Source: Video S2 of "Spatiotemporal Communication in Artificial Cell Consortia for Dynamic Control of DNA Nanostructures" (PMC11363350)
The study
The authors build artificial cells from giant unilamellar lipid vesicles (about 20 µm) and test whether "sender" vesicles holding an enzyme can signal chemically, through pH, to "receiver" vesicles holding a pH-responsive DNA nanoswitch. No living cells are filmed.

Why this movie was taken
It tests one sender type, loaded with acetylcholinesterase, which splits acetylcholine into choline and acetic acid; α-hemolysin pores let the substrate in. Senders and receivers were mixed in a microscope chamber at pH 9 and acetylcholine was added (concentration not given in the main text). Single confocal view, merged channels. Red outlines are taken to be the labelled sender membranes (as in a related figure); filled discs are receivers, with Cy3 in red and Cy5 (excited by FRET from Cy3) in blue. The Cy3/Cy5 balance reports DNA shape: a high ratio means open duplex, a low ratio means folded triplex. Printed clock 0 to about 22.5 min, 11 frames, a little over 2 min apart if evenly spaced. Scale bar 10 µm.

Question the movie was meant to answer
Does the fluorescence of the receivers change over time when senders and acetylcholine are present, and if so, how and in which vesicles?

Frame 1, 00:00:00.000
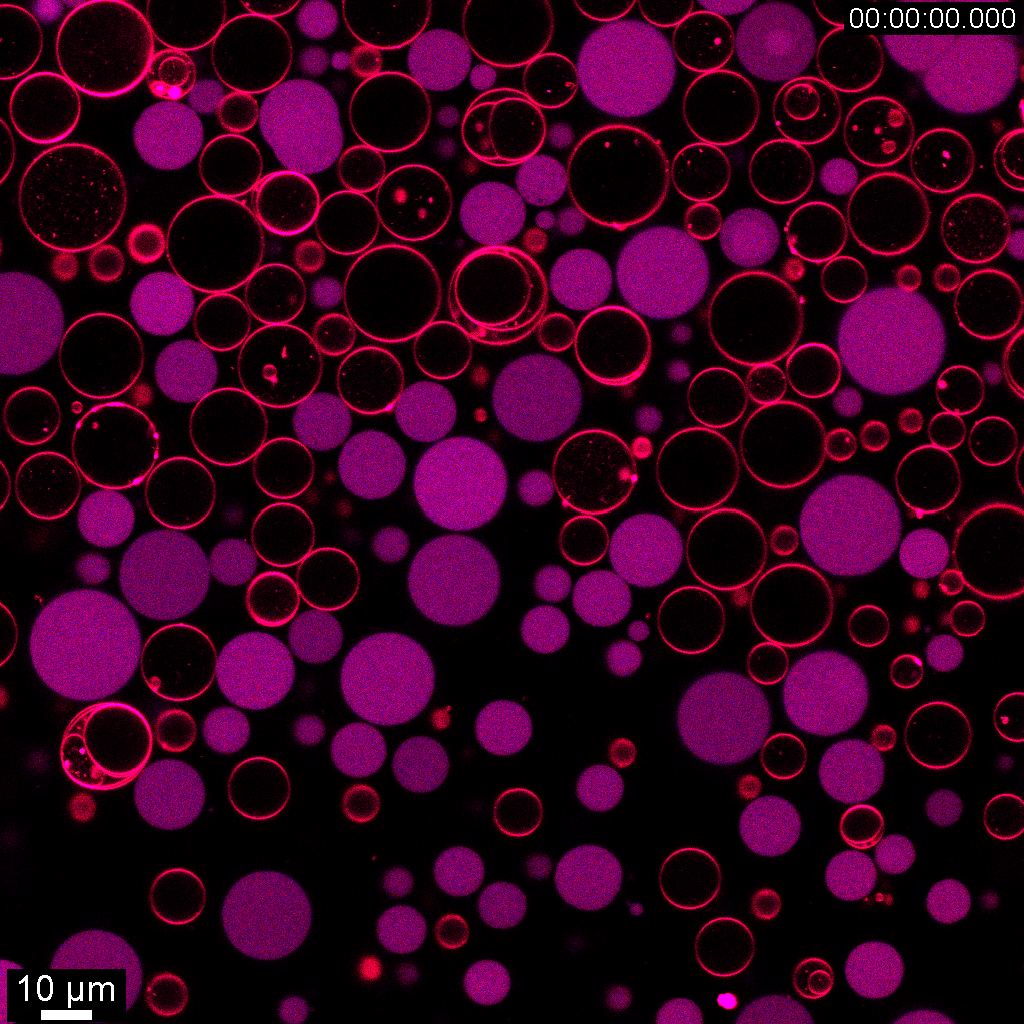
The system is a mixed population of cell-sized lipid vesicles, set up to test whether one kind can signal to another through acid. Senders hold acetylcholinesterase and carry α-hemolysin pores, through which added acetylcholine can enter. The enzyme splits it into choline and acetic acid, which dissociates and releases protons. As acid builds up outside, it should reach the receiver lumens, probably partly as uncharged acetic acid crossing the bilayer. There, protonation, typically of cytosines in such switches, would let the DNA's third strand fold onto the duplex as a triplex, bringing Cy3 and Cy5 closer and raising FRET.

At clock zero the receivers hold their DNA evenly through the lumen, while the medium and most sender lumens are dark, so the nanoswitch is well retained. Senders appear as labelled membranes, some enclosing smaller vesicles, and many sit close to receivers. Both dyes are visible in the receivers, with a similar balance beside senders and far from them. Their differing brightness probably reflects DNA loading or focal height. At pH 9 the switch should be mostly open, and the Cy5 signal may be residual FRET or spectral overlap. This is the baseline; the frame cannot show enzyme activity or whether substrate has already arrived.

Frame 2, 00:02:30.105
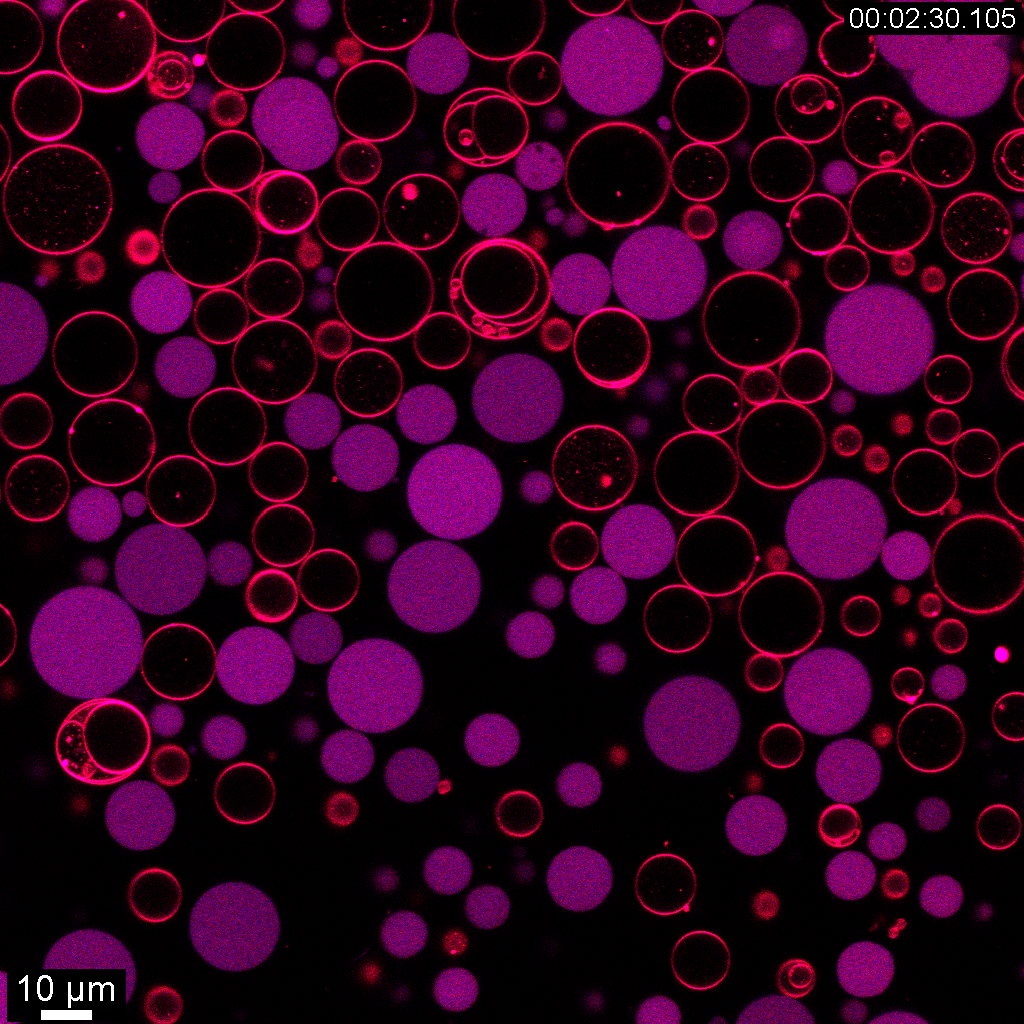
The receivers are starting to fold their DNA. Their Cy3/Cy5 ratio has dropped by about 9%, in every receiver that can be followed, as expected if the first switches are going from open duplex to triplex and FRET is rising. Bleaching of Cy3 alone is a poor explanation, because losing the donor would also dim the FRET-excited Cy5, which instead has risen by about 2%. The step is small, so the next frames must show whether it continues.

Receivers touching senders are no further along than those in the sparse region, and no lumen shows an internal gradient. That fits a largely shared, falling pH: small acids typically diffuse 100 µm in seconds, so acid from many senders would mix through the medium well within this 2.5 min interval. The mixing may not be perfect, since receivers toward one side of the field seem slightly ahead of those on the other. The modest response probably means buffering still holds most lumens above the switch's folding range.

Vesicles drift and rearrange, but the receivers seen in both frames keep their DNA, with the medium still dark, so leakage does not explain the shift.

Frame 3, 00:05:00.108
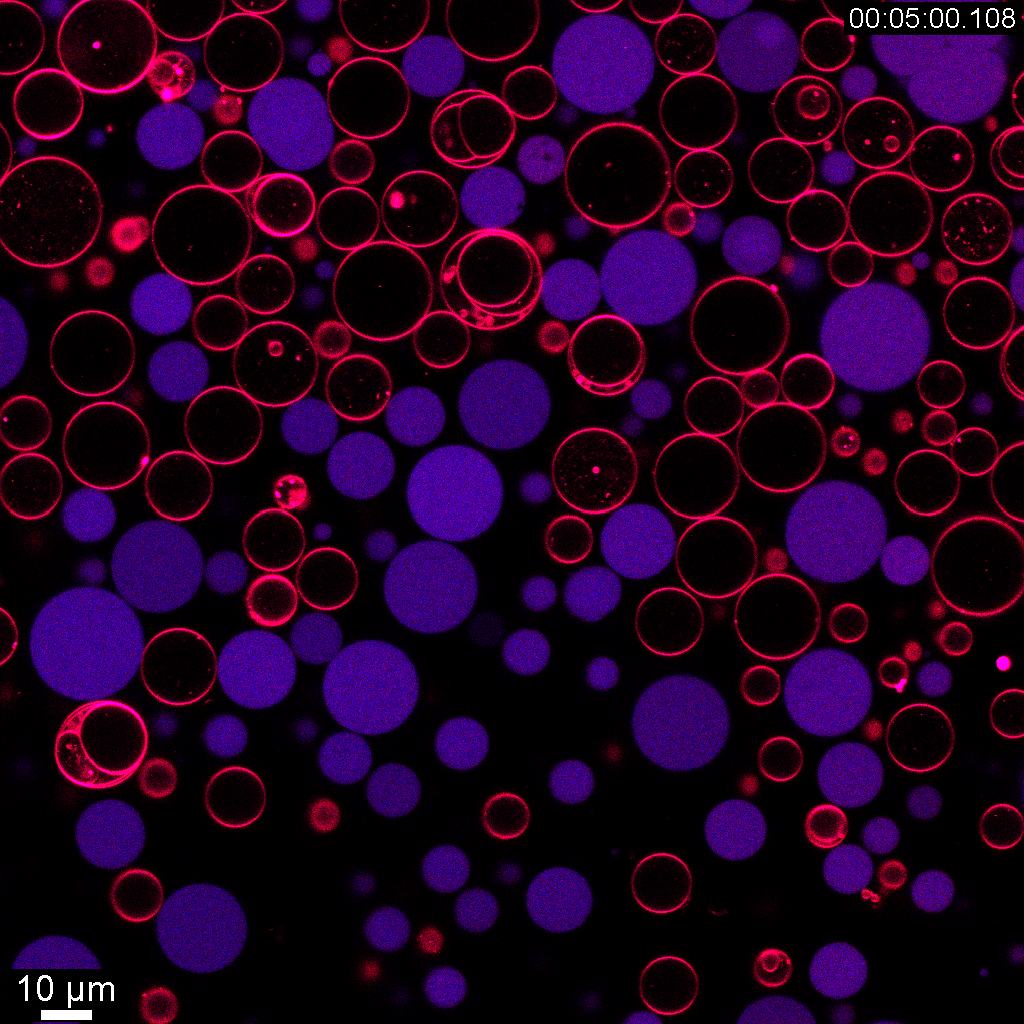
Nearly all receivers are now folding their DNA, which confirms the start seen in the last note. Cy3 has roughly halved while Cy5 has risen by nearly a fifth, the opposite changes expected when duplexes close into triplexes and FRET rises. Sender membranes keep their signal, so a general loss of excitation or detection in the Cy3 channel does not explain it.

The step is far larger than in the first interval: about three quarters of the switch response is now complete. Probably acid first used up buffer, and the lumens have now entered the switch's folding range, where cooperative protonation typically makes closing steep. Receivers far from senders are as far along as those touching them, supporting a shared pool of acid. The pool is not quite uniform, however: the response is graded across the field, about 78% complete toward one side and 71% toward the other, a lag of roughly 15 to 20 s over some 140 µm. Acid or substrate may have built up first on the leading side. One receiver with dark inclusions lags more, at about 60%, although it sits among senders. Acetylcholine also hydrolyses without enzyme, but at neutral pH this acidifies far less than with the enzyme (PMC8781637); only a sender-free control could exclude it here.

One sender has given way to a crumpled, bright vesicle little more than half as wide, perhaps its collapsed remains or a neighbour drifting in.

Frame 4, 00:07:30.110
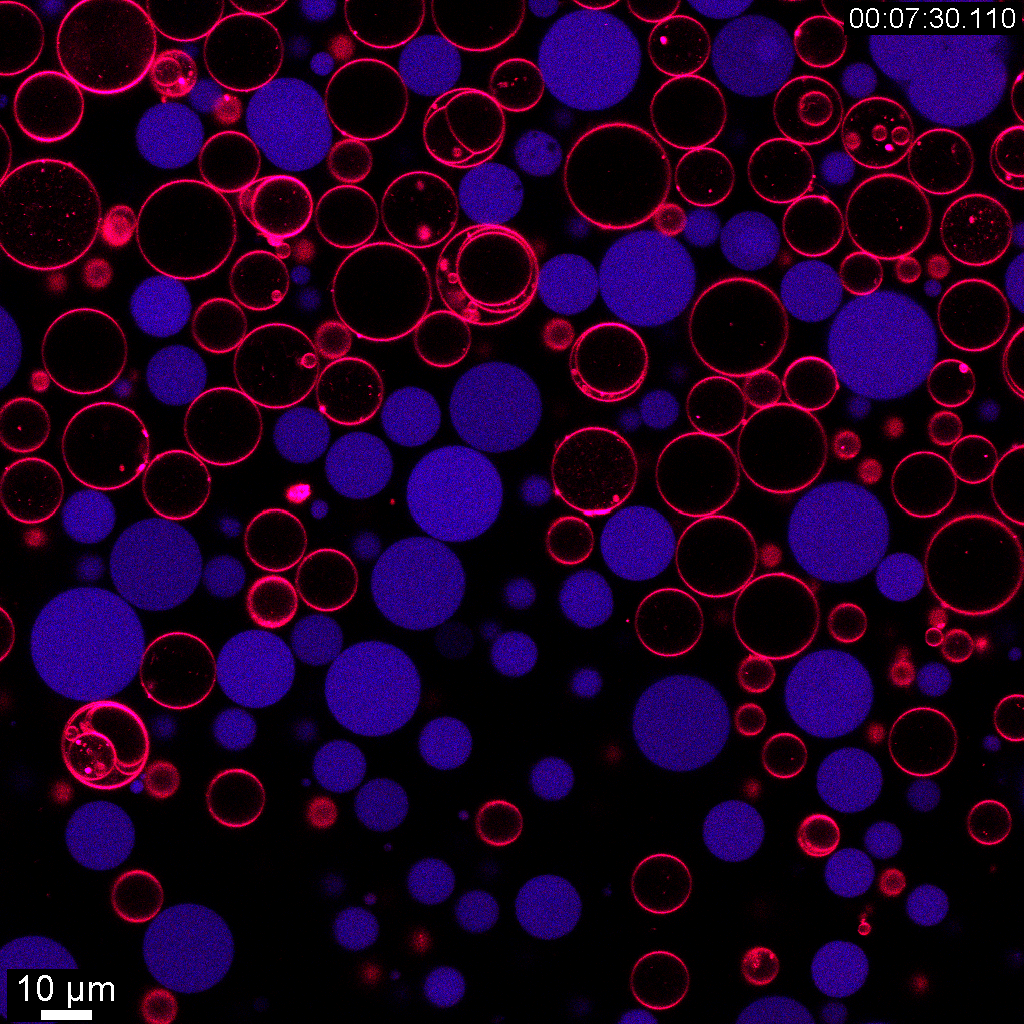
The receivers keep folding their DNA, and most of the switch population now seems closed. Cy3 has fallen by another third in the lumens while Cy5 has risen slightly, so FRET has increased further. The step is smaller than the one before, which suggests the response is approaching its limit. Either few open duplexes remain, or acid production is slowing, since acetylcholinesterase typically loses activity as pH drops. The switch cannot separate these, because once it is closed it no longer reports further acidification.

The receivers that lagged have nearly caught up: the two sides of the field now differ little, and the one with dark inclusions is close to its neighbours. Their delay therefore lay in when acid arrived or was buffered, not in the switch itself. Large and small receivers sit at much the same balance. If acid entry across the membrane set the pace, small vesicles, with more surface per volume, should lead. So the bilayer is probably not the bottleneck, and acetic acid does cross similar lipid vesicles quickly (PMC6976801).

Receivers remain round and the medium dark, so the DNA stays enclosed. The crumpled vesicle of the last note has given way to a smaller, compact bright clump, which favours a collapsed sender condensing into membrane remains over an intact neighbour drifting in.

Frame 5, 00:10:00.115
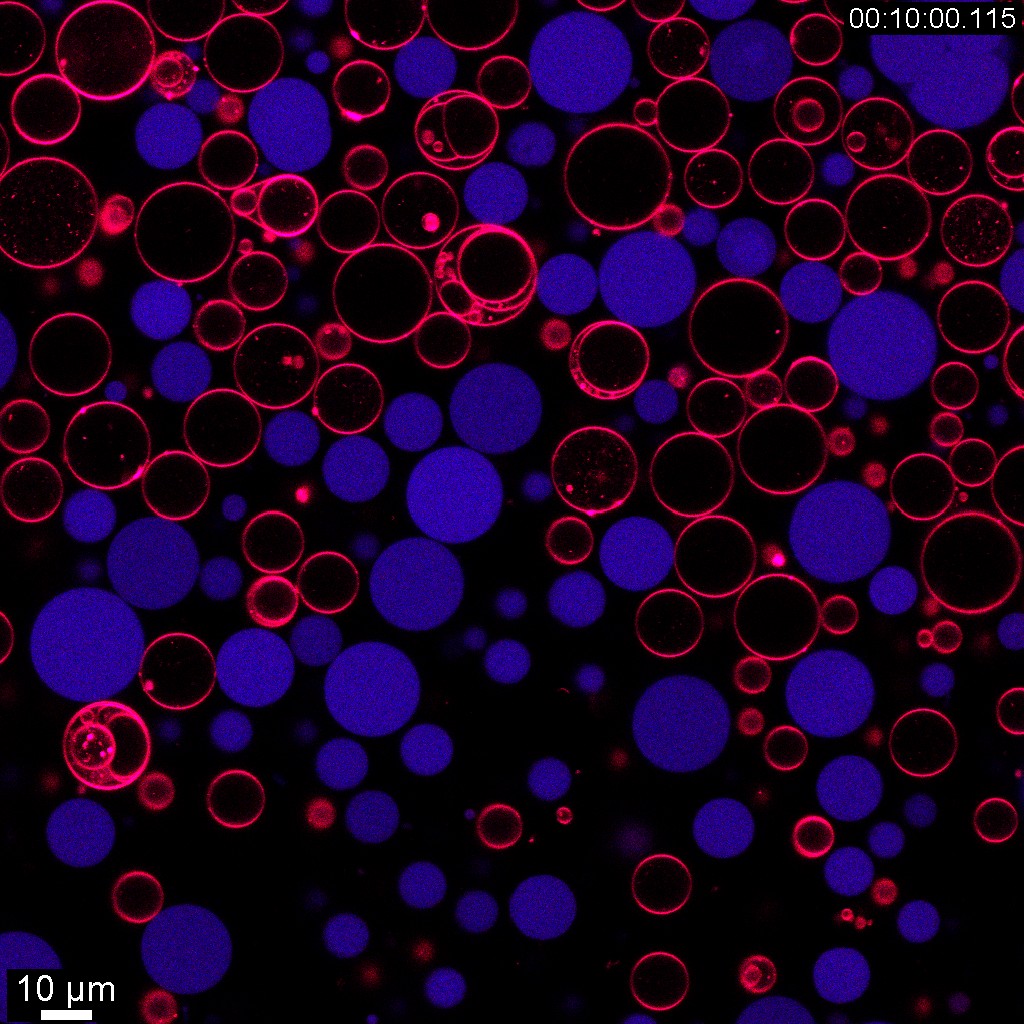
The receivers are close to the end of their response. Across the field their Cy3/Cy5 balance has moved only slightly further toward Cy5, so the last open duplexes are probably folding into triplexes. This step is smaller than the previous one, which supports the earlier reading of a response nearing its limit. The course so far, a slow start, a steep fall in Cy3 and then a levelling off, is what a cooperative switch would show as pH falls through its folding range. The senders may still be making acid, but a closed switch cannot report it.

Lumens of all sizes, beside senders or apart from them, again match in balance, and they keep their DNA in a dark medium. The acid therefore has not visibly damaged the receivers. Near the top of the field, a smaller sender with a bright membrane patch now sits where a large one was; the large one may have ruptured or drifted away, and this interval is too long to tell.

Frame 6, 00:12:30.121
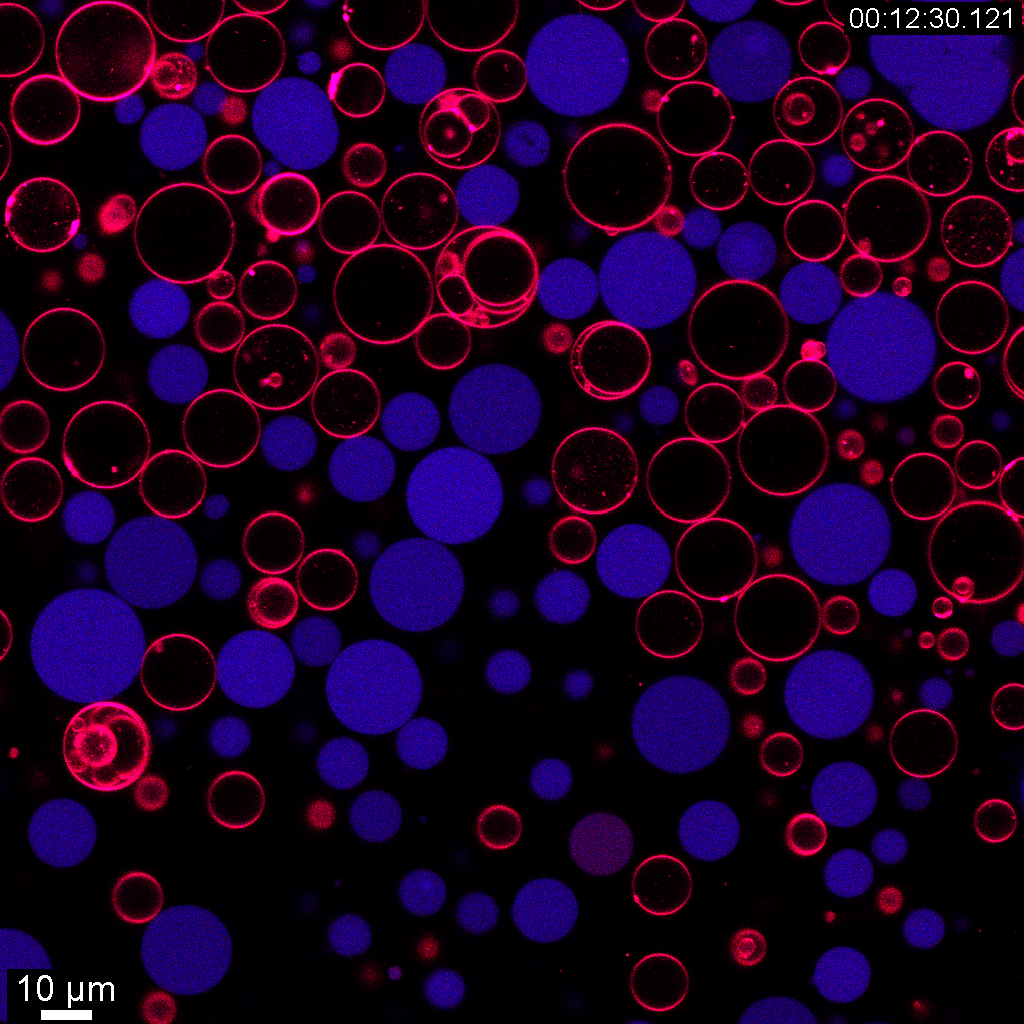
The receivers have essentially reached a plateau. Their Cy3/Cy5 ratio falls by only about 5% over this interval, beside senders or apart from them, so nearly all the switches that can fold have done so and a last few percent are probably still closing. A stable balance also suggests the acid is not being lost from the medium.

One receiver in the sparse region breaks the uniformity. Its lumen has a Cy3/Cy5 ratio about 2.6 times that of its neighbours, though a sender lies close by. A blurred, similarly tinted vesicle was near that spot before, so this one probably drifted into focus rather than reopening its DNA. Sharing the same medium, it may have an unusually acid-resistant membrane or more buffering inside, or carry DNA with too little working Cy5; one frame cannot separate these. It qualifies the earlier reading that all lumens match.

A large speckled sender at the left edge has been replaced by a smaller, still speckled one with bright membrane patches, about a third narrower (21 to 14 µm). The shared speckling and the thick patches favour one vesicle that lost volume and gathered its surplus bilayer, though exchange cannot be excluded.

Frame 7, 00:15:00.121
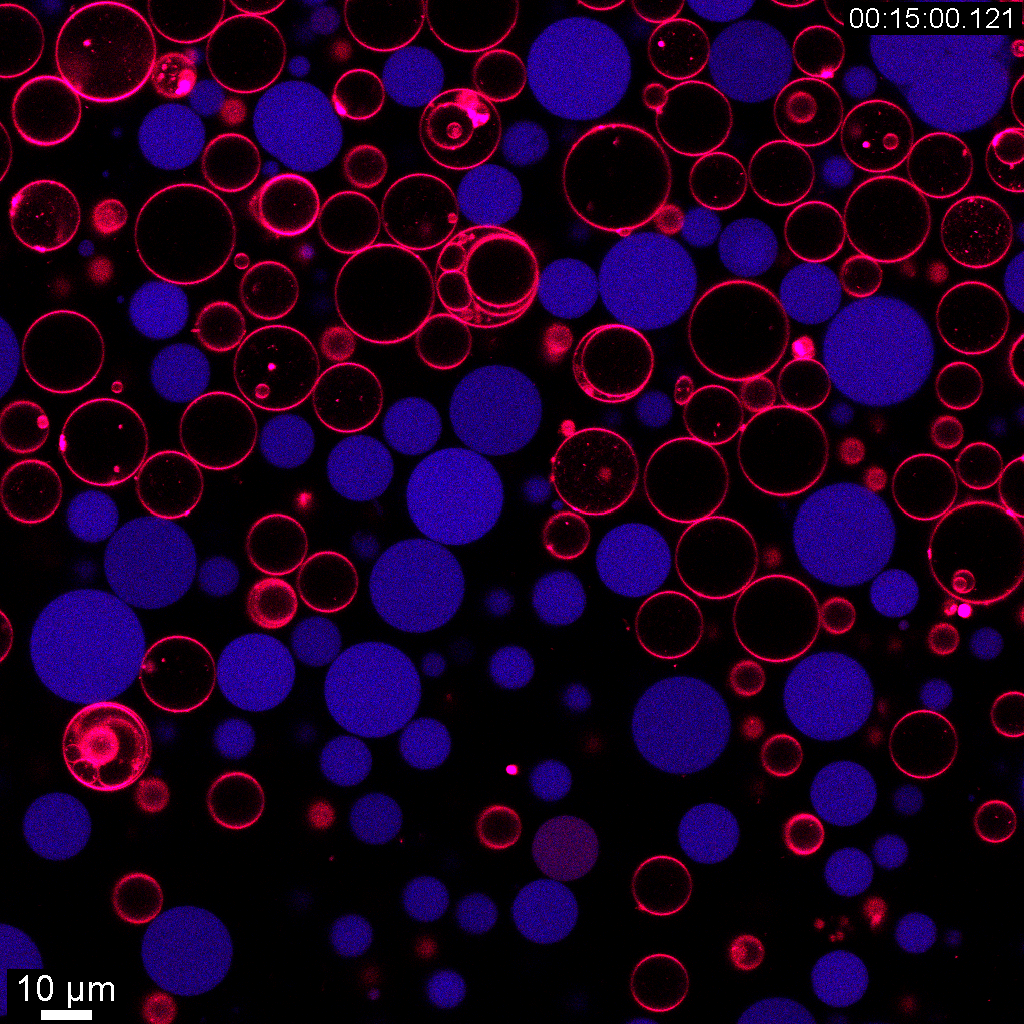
The receivers hold their plateau. Their Cy3/Cy5 ratio falls by only about 4% more, so the DNA stays folded as triplex 2.5 min further on and the shared medium has probably not drifted back toward alkaline pH. Whether the senders are still making acid cannot be told, because the closed switches are close to saturation.

The exceptional receiver has drifted next to a normally folded one, yet keeps its high share of Cy3. Two neighbours in the same medium with such different balances point to a property of that vesicle, such as its membrane, internal buffering or DNA, rather than a local pocket of higher pH. It shows no clear catching up, which makes merely slow acid entry less likely, though a very tight membrane remains possible.

In one multicompartment sender near the top, a small inner compartment has given way to a bright membrane clump. It may have collapsed, or moved through the focal plane.

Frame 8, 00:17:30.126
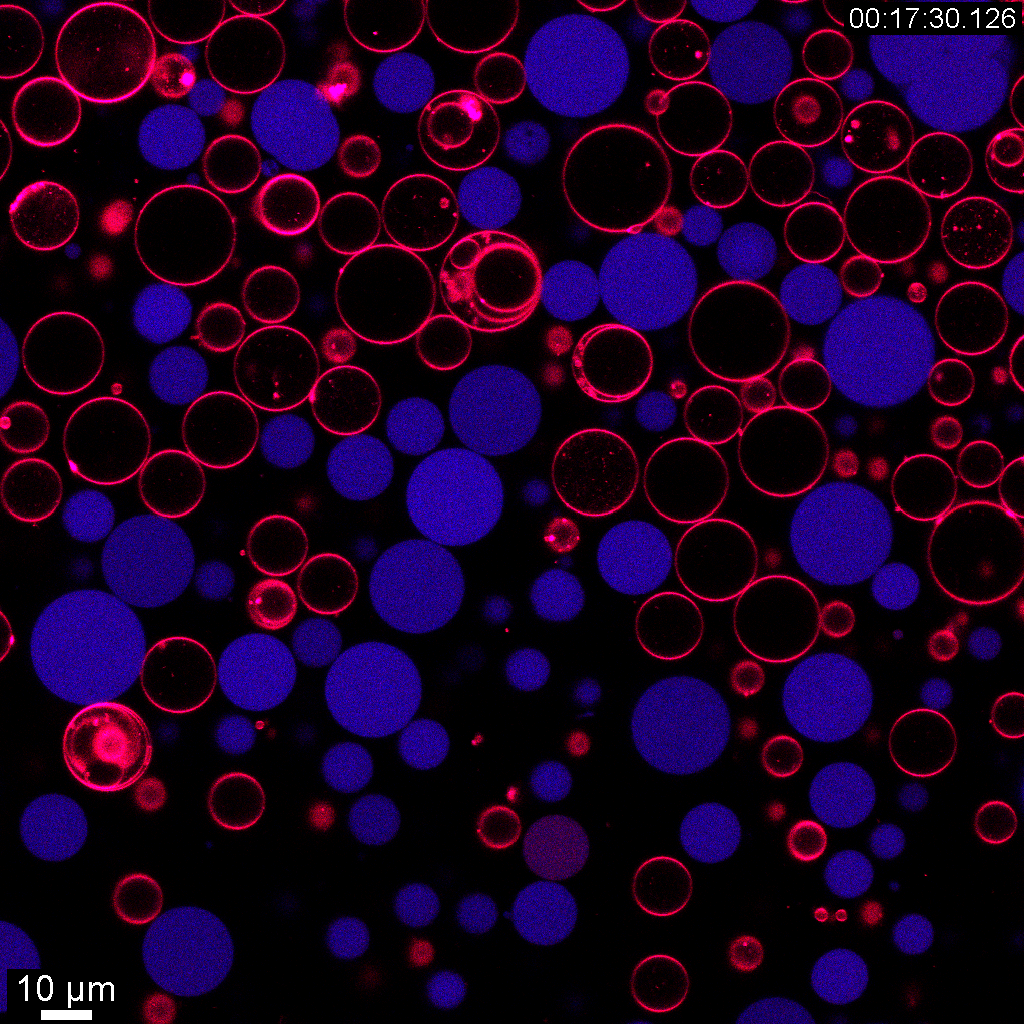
The receivers stay at their plateau, so their DNA remains folded as triplex. Their Cy3/Cy5 balance shows no clear change beside senders or apart from them. The brightness of the lumens also holds, so neither dye bleaching nor DNA leakage is visibly eroding the signal. The medium has probably not lost its acid, though the saturated switch cannot say whether pH is still falling.

The exceptional receiver keeps its high Cy3 share beside the same folded neighbour. It has now failed to catch up over 5 min, about the time in which most receivers made their main shift, which favours faulty or differently labelled DNA, or strong internal buffering, over merely slow acid entry.

The senders change more. Near the top, the patch-bearing sender that had already lost size has given way to a small, blurred vesicle with a bright clump, as if it had collapsed further, though it may also have left focus. A smaller sender just below a large speckled one is now about a quarter narrower, from 9 to 7 µm, and carries a new membrane clump. In the multicompartment sender near the top, the inner vesicle now shows a wider outline beside a smaller clump, which favours movement through the focal plane over the collapse suggested last time.

